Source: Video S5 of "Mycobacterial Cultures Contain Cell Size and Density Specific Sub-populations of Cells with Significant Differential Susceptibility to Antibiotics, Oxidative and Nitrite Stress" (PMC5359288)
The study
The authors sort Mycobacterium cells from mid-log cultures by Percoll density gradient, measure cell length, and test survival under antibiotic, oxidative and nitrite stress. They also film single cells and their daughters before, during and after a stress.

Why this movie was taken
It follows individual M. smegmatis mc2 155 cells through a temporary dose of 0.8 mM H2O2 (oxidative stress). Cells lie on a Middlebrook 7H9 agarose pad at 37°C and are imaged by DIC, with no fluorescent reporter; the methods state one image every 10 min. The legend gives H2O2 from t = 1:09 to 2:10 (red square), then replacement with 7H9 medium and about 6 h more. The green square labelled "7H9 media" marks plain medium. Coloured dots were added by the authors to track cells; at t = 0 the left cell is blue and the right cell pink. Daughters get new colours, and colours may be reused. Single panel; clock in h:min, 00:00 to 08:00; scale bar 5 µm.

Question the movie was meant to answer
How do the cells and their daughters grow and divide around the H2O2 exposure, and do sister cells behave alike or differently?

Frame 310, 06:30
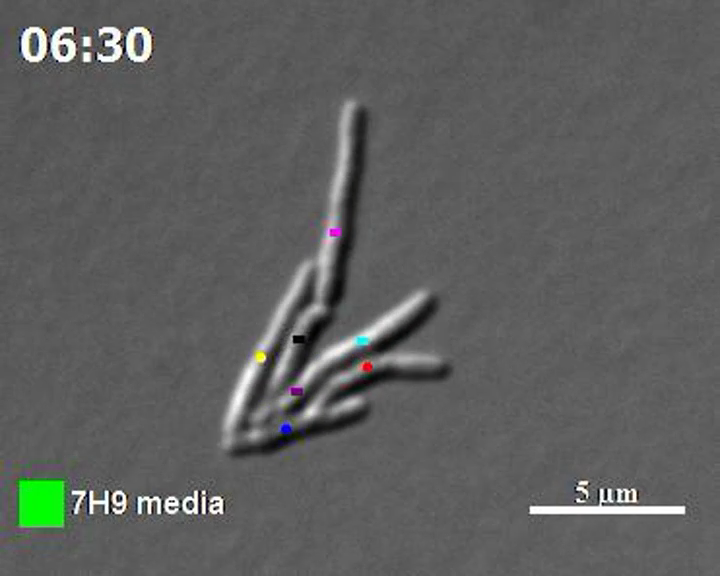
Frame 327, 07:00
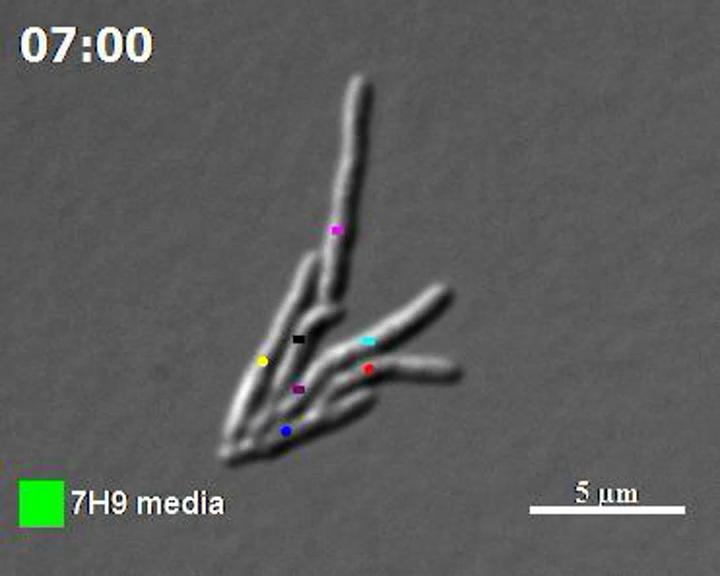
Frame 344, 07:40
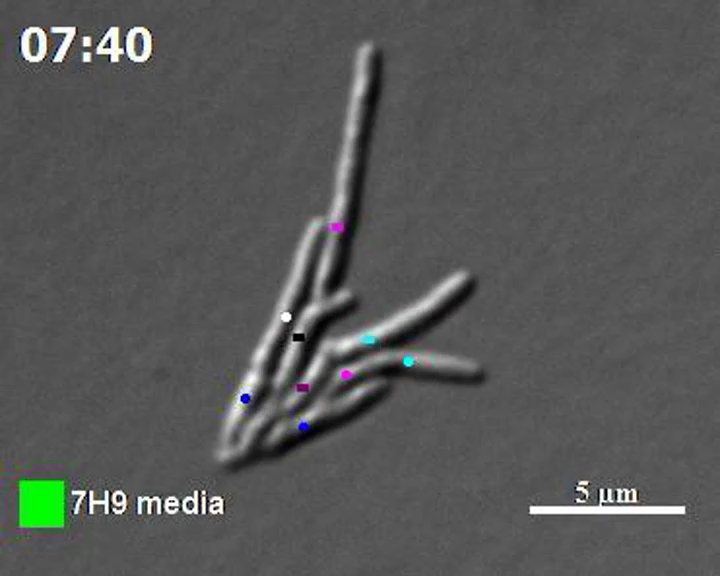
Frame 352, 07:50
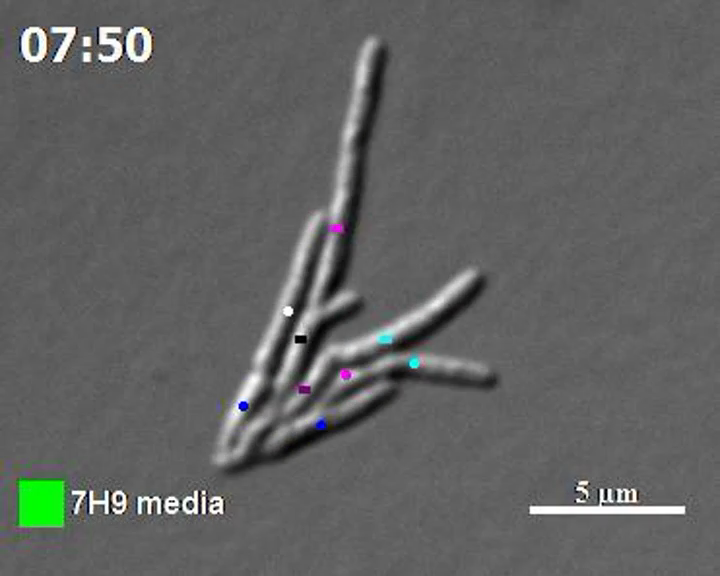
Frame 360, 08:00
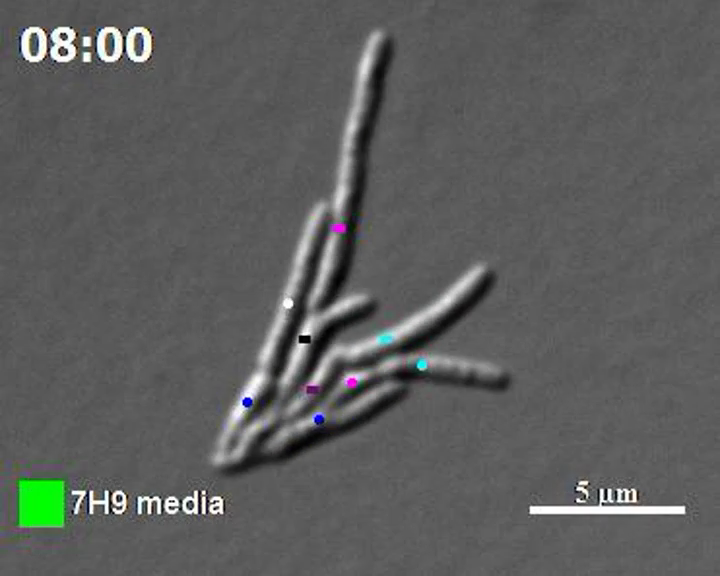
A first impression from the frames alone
Division is marked about an hour before the cells visibly kink apart. Frames: the authors change markers at 06:30, but the rod remains a smooth bow through 07:20. A sharp angular kink appears only by 07:40. Green-circle and the pink-marked founder, with room to move, snapped within one interval. Inference: either cytokinesis finished near 06:30 and the outer wall held for an hour under crowding, or the early call rests on a subtle cue and separation occurred near 07:30. The choice moves this cell's cycle from about 5 h to about 6 h and so changes the size of the sister delay. If the first reading holds, crowding may uncouple septum completion from wall rupture.

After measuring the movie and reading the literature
A faint pinch marked before the sharp bend
In this film one bacterium was relabelled as two cells when a faint pinch appeared at its middle, and the two halves bent sharply apart about an hour later; two of the paper's other films each show one similar delay.

What this movie cannot show comes first: DIC does not reveal when the septum closed or when the wall broke, so the proposed uncoupling of the two by crowding is untested.

Mycobacteria build a septum inside an intact outer wall, which then breaks, often throwing the daughters into a V. Here one cell was relabelled as two at 06:30, and its sharp kink appeared between 07:20 and 07:40; images at 07:10 and 07:30 are missing. The 50-70 minute lag is real. The 'smooth bow' is not quite right: the halves open gradually, from 18 degrees at 06:30-06:40 to 25 at 07:00, 35 at 07:20 and 57 at 07:40.

A faint pinch explains the early call. Following the cell's bright ridge, the notch at the later kink is absent or shallow (0-3.2 grey levels) in eight images before 06:30, 17.5 at 06:30 and 58.6 at 07:40. None of 45 comparison stretches reached 17; seven of those were poor traces, leaving 0 of 38. An earlier, cruder version of this test failed: strips that did not follow the cells gave dips as deep as 58.8 and hinted at a start around 06:10.

The paper speaks of constriction and of onset of division, and the same laboratory later used clear constriction in DIC to identify dividing cells. That the markers follow constriction is an inference, about 75% likely for this cell.

The lag is the minority. Of 13 divisions I could score in Videos 3-6, nine kinked in the same step as relabelling, three lagged and one parted straight. Video 4's lagging cell shows a broken edge when relabelled; Video 6's shows no clear onset of a pinch. Both had an open side, and several touching cells kinked at once, which weakens crowding as the cause. It does not exclude it: the lagging cells had sisters near one end. All lags followed peroxide, in second divisions, so stress, generation and neighbours cannot be separated.

M. smegmatis is already known to separate fast, either in a V or straight, the latter more often when confined (PMC4999543). Rupture near 06:30 followed by growth, or rupture just before 07:40, both remain open.

The practical point is modest. By relabelling, this sister pair differs by 80 minutes; using this cell's kink against green-square's relabelling gives 140-150, a mixed criterion. In Video 6 the same change turns 10 minutes into 70. No row of Fig. 7E matches this pair, and the lineages in Figs 5, 6, S4 and S5 are from other recordings. A membrane dye with one-minute imaging would settle when the wall breaks.

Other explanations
(1) Wall already ruptured near 06:30 in 'straight' mode, kink from later growth: about 35% (compatible with constriction scoring). For: PMC4999543 shows fast straight separation of M. smegmatis, more often when confined; green-square here parts without a V. Against: rupture unresolved; notch and angle keep increasing. (2) Constriction at 06:30, rupture at 07:20-07:40: about 40%, also compatible. For: largest angle jump (34.7 to 57.5 deg) and notch jump (30.8 to 58.6) fall there. Against: 20-min gap between images. (3) Septum complete, rupture held back by crowding: about 12%. Against: cells touching neighbours kinked in one step (both founders, green-circle, Video 6 pink), and Videos 4 and 6 lagged with an open flank. For: all lagging cells did have a sister touching or near one end, so neighbours are not excluded. (4) Premature call without any cue: about 8%; against: notch at 06:30. (5) Post-peroxide or later-generation effect: untested lead; all 3 lags plus green-square are among 7 scored second divisions, none among 6 first divisions, but peroxide, generation and neighbours are confounded. (6) Bend within one daughter: under 5%.

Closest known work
PMC4999543 (opened), the nearest: M. smegmatis separates within about 10-20 ms after septation, V-shaped or straight; confinement and adhesion favour straight. Left over here: one cell with a notch about an hour before its kink, plus two similar lags, after peroxide; no new mechanism. PMC3438161 (passages opened): septal PBP1a spots precede bright-field invagination and separation by 160 min; different marker, no crowding test. PMC8151439 (passages opened): same laboratory, constriction used to identify division and V-snapping placed after it; no lag timing found. PMC5871693 (passages opened): review of V-snapping. PMC5430687, PMC7064781: search abstracts only; hydrolase mutants with poor separation.

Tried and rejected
Whole-cell curvature tracing: corrupted by inpainted markers. Wandering best-site ratio: used only for the arm angle. Fixed-strip notch test: comparison strips did not follow the cells, and it did not separate the site from the noise (null maximum 58.8); replaced by ridge following, a choice made after seeing that failure. Video 6 contrast test: no clear onset. Matching the pair to a Fig. 7E row: none fits. Searches found no paper timing cytokinesis against rupture under crowding, in a limited literature. Crowding as the sole cause: disfavoured, not excluded.

